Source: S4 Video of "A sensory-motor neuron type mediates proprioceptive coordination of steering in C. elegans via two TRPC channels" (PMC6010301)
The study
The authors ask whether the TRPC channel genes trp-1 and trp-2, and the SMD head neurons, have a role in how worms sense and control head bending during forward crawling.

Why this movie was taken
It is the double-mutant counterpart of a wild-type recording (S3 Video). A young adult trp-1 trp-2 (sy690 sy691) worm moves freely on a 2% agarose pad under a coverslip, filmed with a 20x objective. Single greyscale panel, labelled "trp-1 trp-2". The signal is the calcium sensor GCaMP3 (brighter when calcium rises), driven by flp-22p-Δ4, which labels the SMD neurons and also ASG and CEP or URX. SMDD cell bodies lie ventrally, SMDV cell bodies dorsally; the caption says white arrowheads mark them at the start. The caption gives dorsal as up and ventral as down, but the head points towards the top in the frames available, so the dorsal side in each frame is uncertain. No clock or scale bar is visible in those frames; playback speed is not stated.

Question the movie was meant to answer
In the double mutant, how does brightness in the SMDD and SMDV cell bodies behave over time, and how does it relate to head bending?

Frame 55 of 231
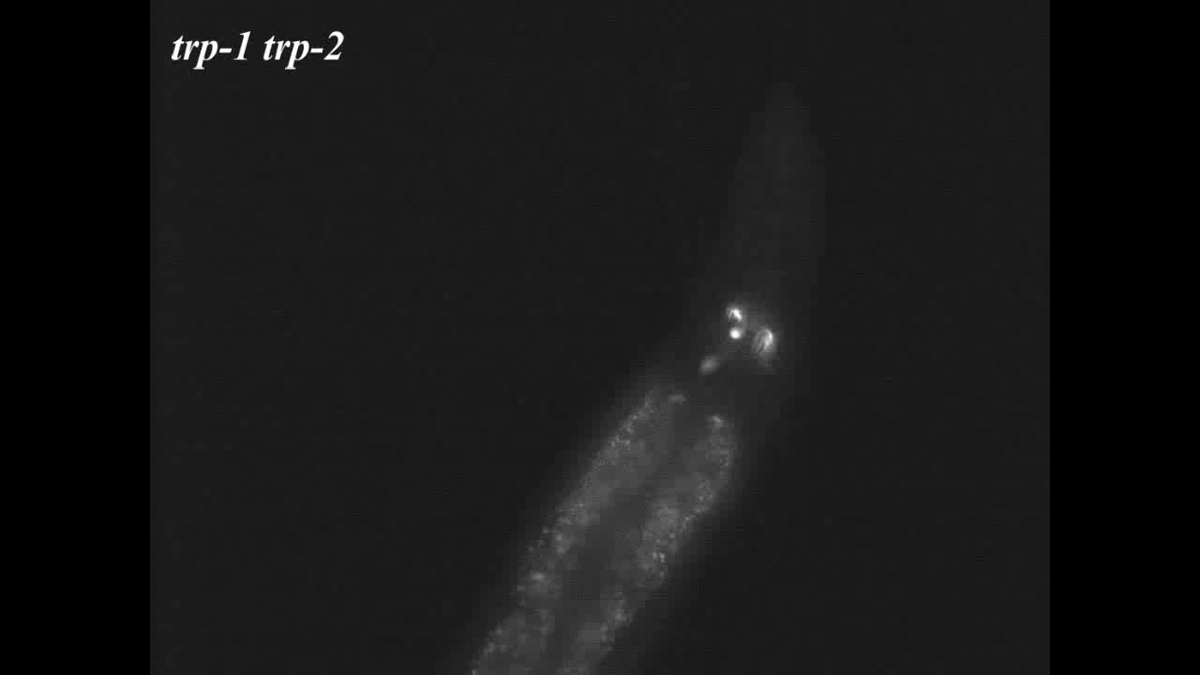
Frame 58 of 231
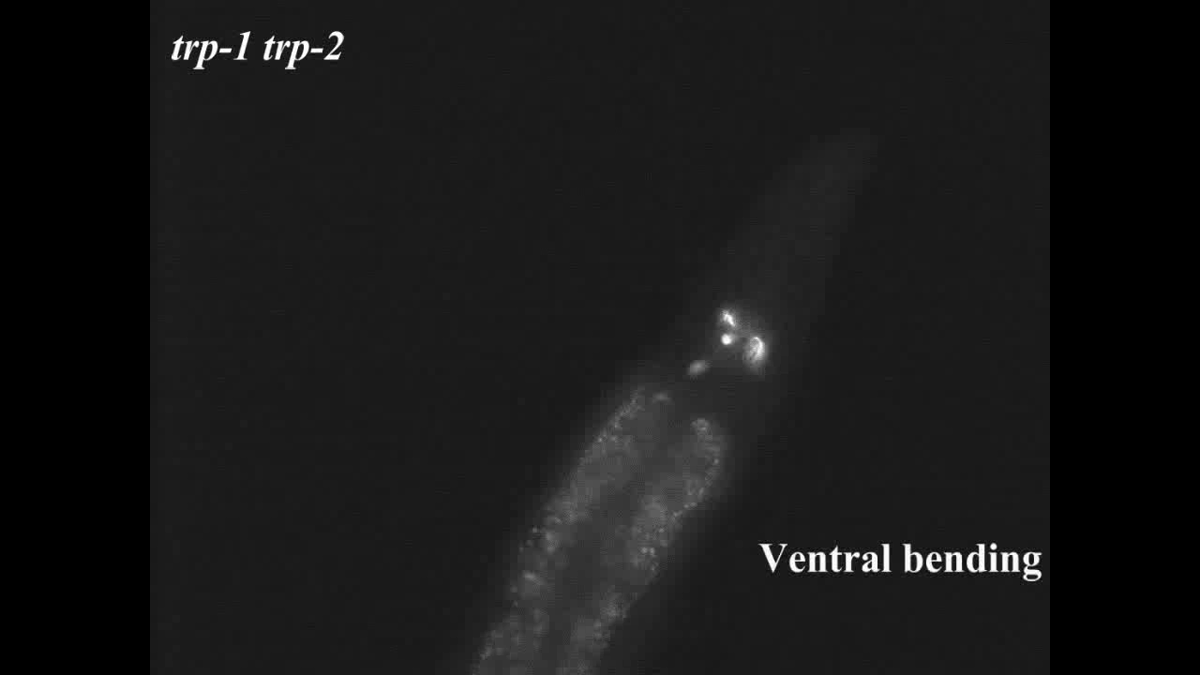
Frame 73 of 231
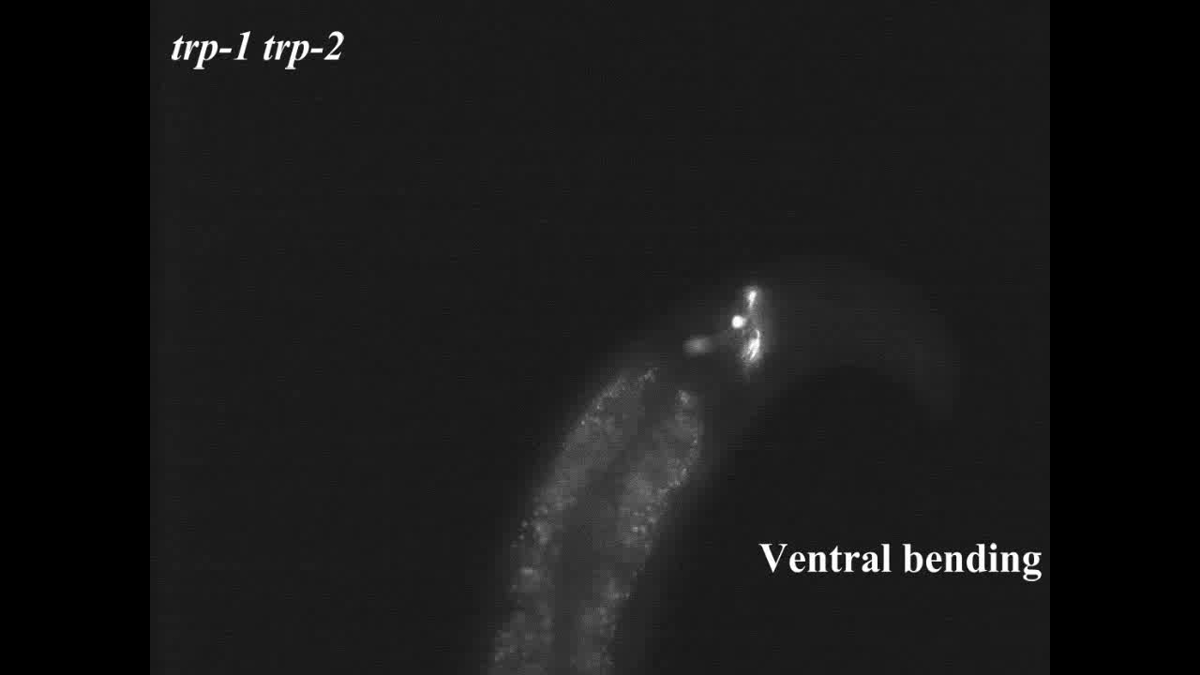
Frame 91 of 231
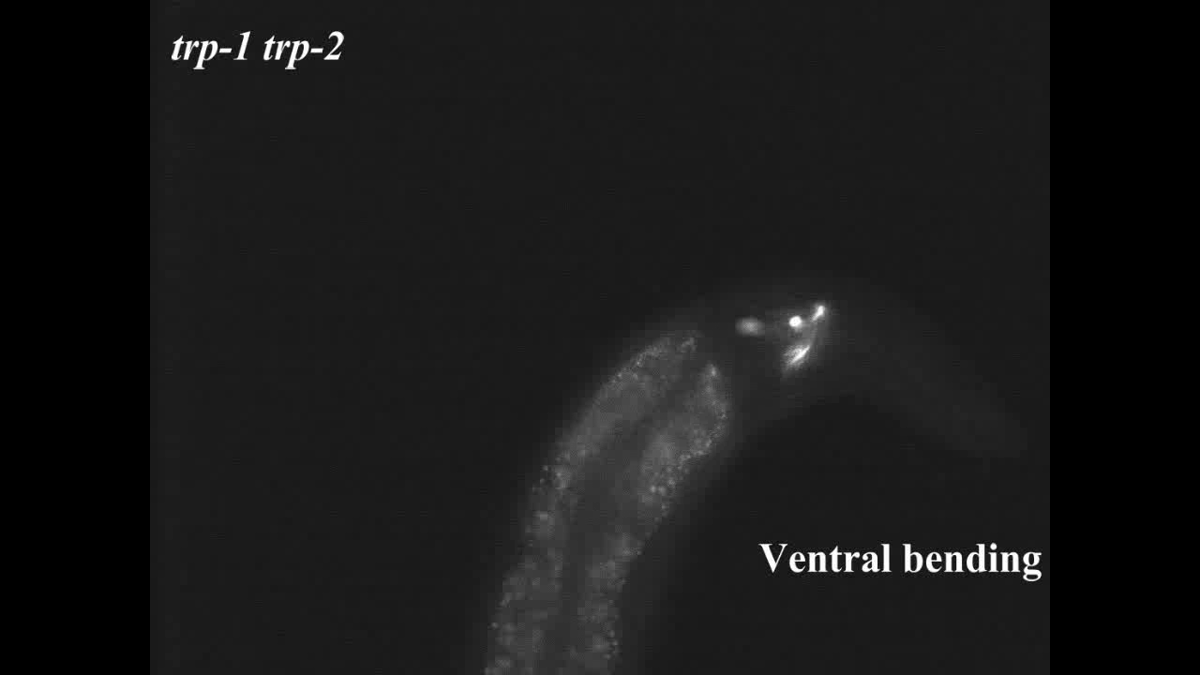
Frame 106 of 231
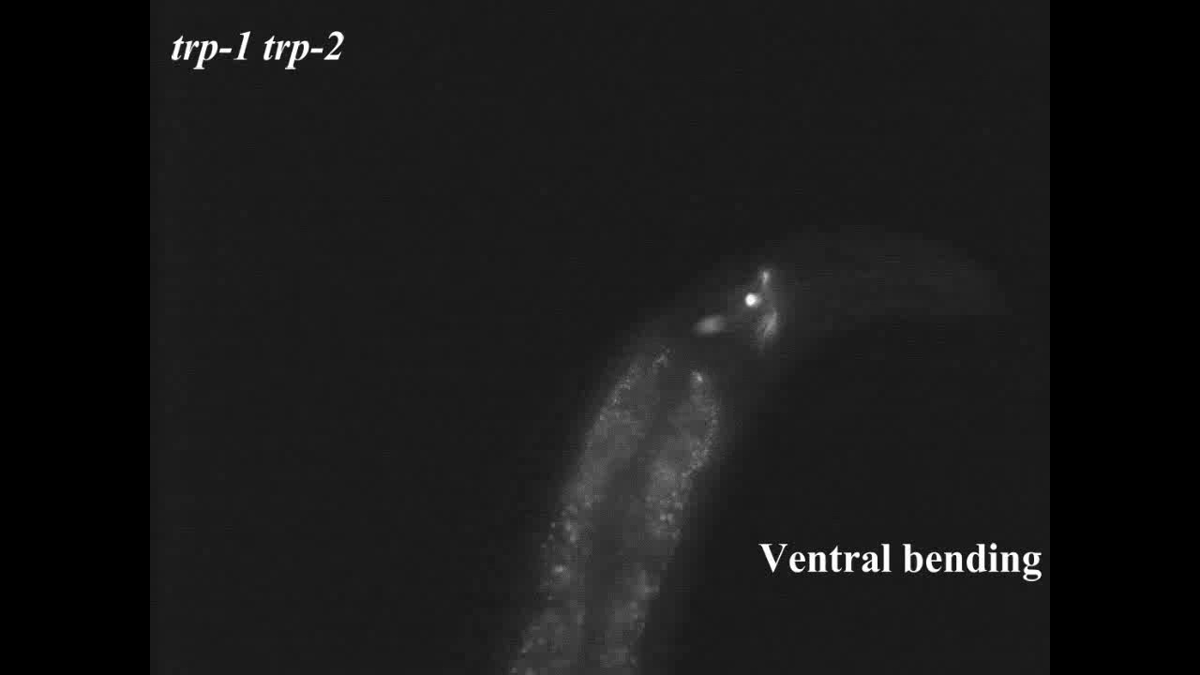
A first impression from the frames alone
Neurite signal depends on swing direction, not just on head posture. Seen: at roughly similar, nearly straight or mildly ventral head postures, the neurites are bright when the head is swinging ventrally (58, 172-176) and dim when it is swinging back dorsally (118, 211-215). The opening frames, at a similar posture during unwinding, are also dim. The same loop appears in both cycles. Inference: the neurite calcium may report the ventral motor command or bend velocity more than static bend angle, so that some phase-leading signal survives without these TRPC channels. Sensor kinetics would give the opposite sign, with more light during unwinding.

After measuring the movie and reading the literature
Nerve-ring signal runs ahead of head bending
In one worm lacking two candidate stretch channels, over two head-swing cycles, nerve fibres in the head were brighter while the head swung towards the belly than while it swung back through the same angle; what causes this was not tested.

A worm's head swings from side to side as it crawls. SMD neurons help drive the swings, and the source paper argues that SMDD also senses them through TRP-1 and TRP-2. This movie shows one worm lacking both. The first reader saw that nerve-ring fibres are brighter when the head swings ventrally than when it returns through the same posture.

The tests that would settle the cause could not be run: there is one worm, two cycles, no red reference, no passive bending, and the wild-type movie gives no usable nose angle.

The observation itself holds in 2 of 2 ventral swings. At 20 degrees ventral the ventral fibres read 193 swinging in and 64 swinging out, then 161 and 93; the dorsal fibre agrees, as does a second bend measure. Sensor lag would turn the loop the other way. Gut brightness differs by 10% or less at matched angles, though its small change goes the same way as the fibres. Dim fibres stay sharp, and summed light more than doubles.

Several results weaken the reading. The ventral lead is 0.8 s in cycle 1 and 0.2 s in cycle 2, and the rise starts about 35 degrees dorsal in one and 8 degrees ventral in the other. Velocity improves the fit within the data (R2 0.61 to 0.85) but, carried to the other cycle, helps in one direction and hurts in the other for the ventral fibres. At equal nose angle the bundle is shorter swinging in, so local shape is not equal. The posterior blob, first used as a control, follows the fibres slowly and is not one.

The SMDV soma hardly loops. Smoothing the fibre signal describes it well (r 0.99), but bend angle does nearly as well (0.95-0.97), and the fibres may belong to several cells, since the promoter also labels URX/CEP and ASG.

A motor drive that survives without these channels is the likeliest cause, at about even odds. The authors suggest such a wave from VB1, and SMD rhythms persist in immobilised worms. Other stretch sensing, or local strain, would look the same.

The paper plots most of this. Its SMDD box lies on the ventral bundle, and Fig 2D appears to be this recording, with SMDD rising at the end of dorsal bending. The text reports only the reversed correlation. By eye, none of the other nine mutants in S9 shows so clear a lead, so this may be one animal's pattern. It is a real loop in one worm, largely plotted and not discussed, of modest interest.

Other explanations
1. Remaining stretch or stretch-rate sensing, or local nerve-ring strain that differs from nose angle: about 25%. For: angle plus velocity R2 0.85; bundle shorter on the way in at equal angle. Against: shape adds little to R2 (0.61 to 0.66), but it was measured from brightness. Not excluded.
2. Optical effect of shape or focus as the main cause: about 15%. For: single channel, shortening bundle, gut loops slightly the same way. Against: dim fibres stay sharp; summed light more than doubles; both sides rise together; gut changes by 10% or less.
3. Something else, or no stable relation beyond these two cycles: about 10%.
Not exclusive: a mixture of cells. S7B shows URX/CEP and ASG labelled beside SMD; fibre ownership cannot be resolved here.
Rejected as sole cause: sensor kinetics (wrong sign); pure velocity code (R2 0.24, held-out -0.44 to 0.17).

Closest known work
Nearest: PMC6010301 (source, opened): the same recording, SMDD and angle plotted. Left as new: the loop measured at matched angle, the dorsal fibre, and the small soma loop, in one worm.
PMC7014571 (opened at passages): SMD rhythm in immobilised worms, tied to bend phase when moving; wild-type channels.
PMC8560089 (opened at passages): model in which muscle moment switches fast, curvature relaxes after it, and feedback combines curvature and its rate; no SMD imaging, no mutant.
PMC4854516 (opened at passages): RME soma and process calcium correlate; different cell.
PMC6325537 (opened at passages): RIA nerve-ring calcium in position-velocity space, driven by SMD, slightly lagging movement; opposite timing.
PMC12193037 (opened at passages): feedback model with SMD. PMC8439659 (abstract only): velocity and curvature decoding.

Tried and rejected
First tracker locked on to the posterior blob; reseeded and checked by eye. The blob was then taken as an inert control; a check shows it follows the fibres slowly, so that use is withdrawn. Gut kept as a weak reference only. Velocity-only code rejected; angle-plus-velocity does not hold up reliably across cycles. Low-pass account of the soma tested against plain angle: only slightly better. Dropping frames 91-97 changes nothing. Wild-type peaks listed, no nose angle, no claim. S9 read by eye, not digitised.

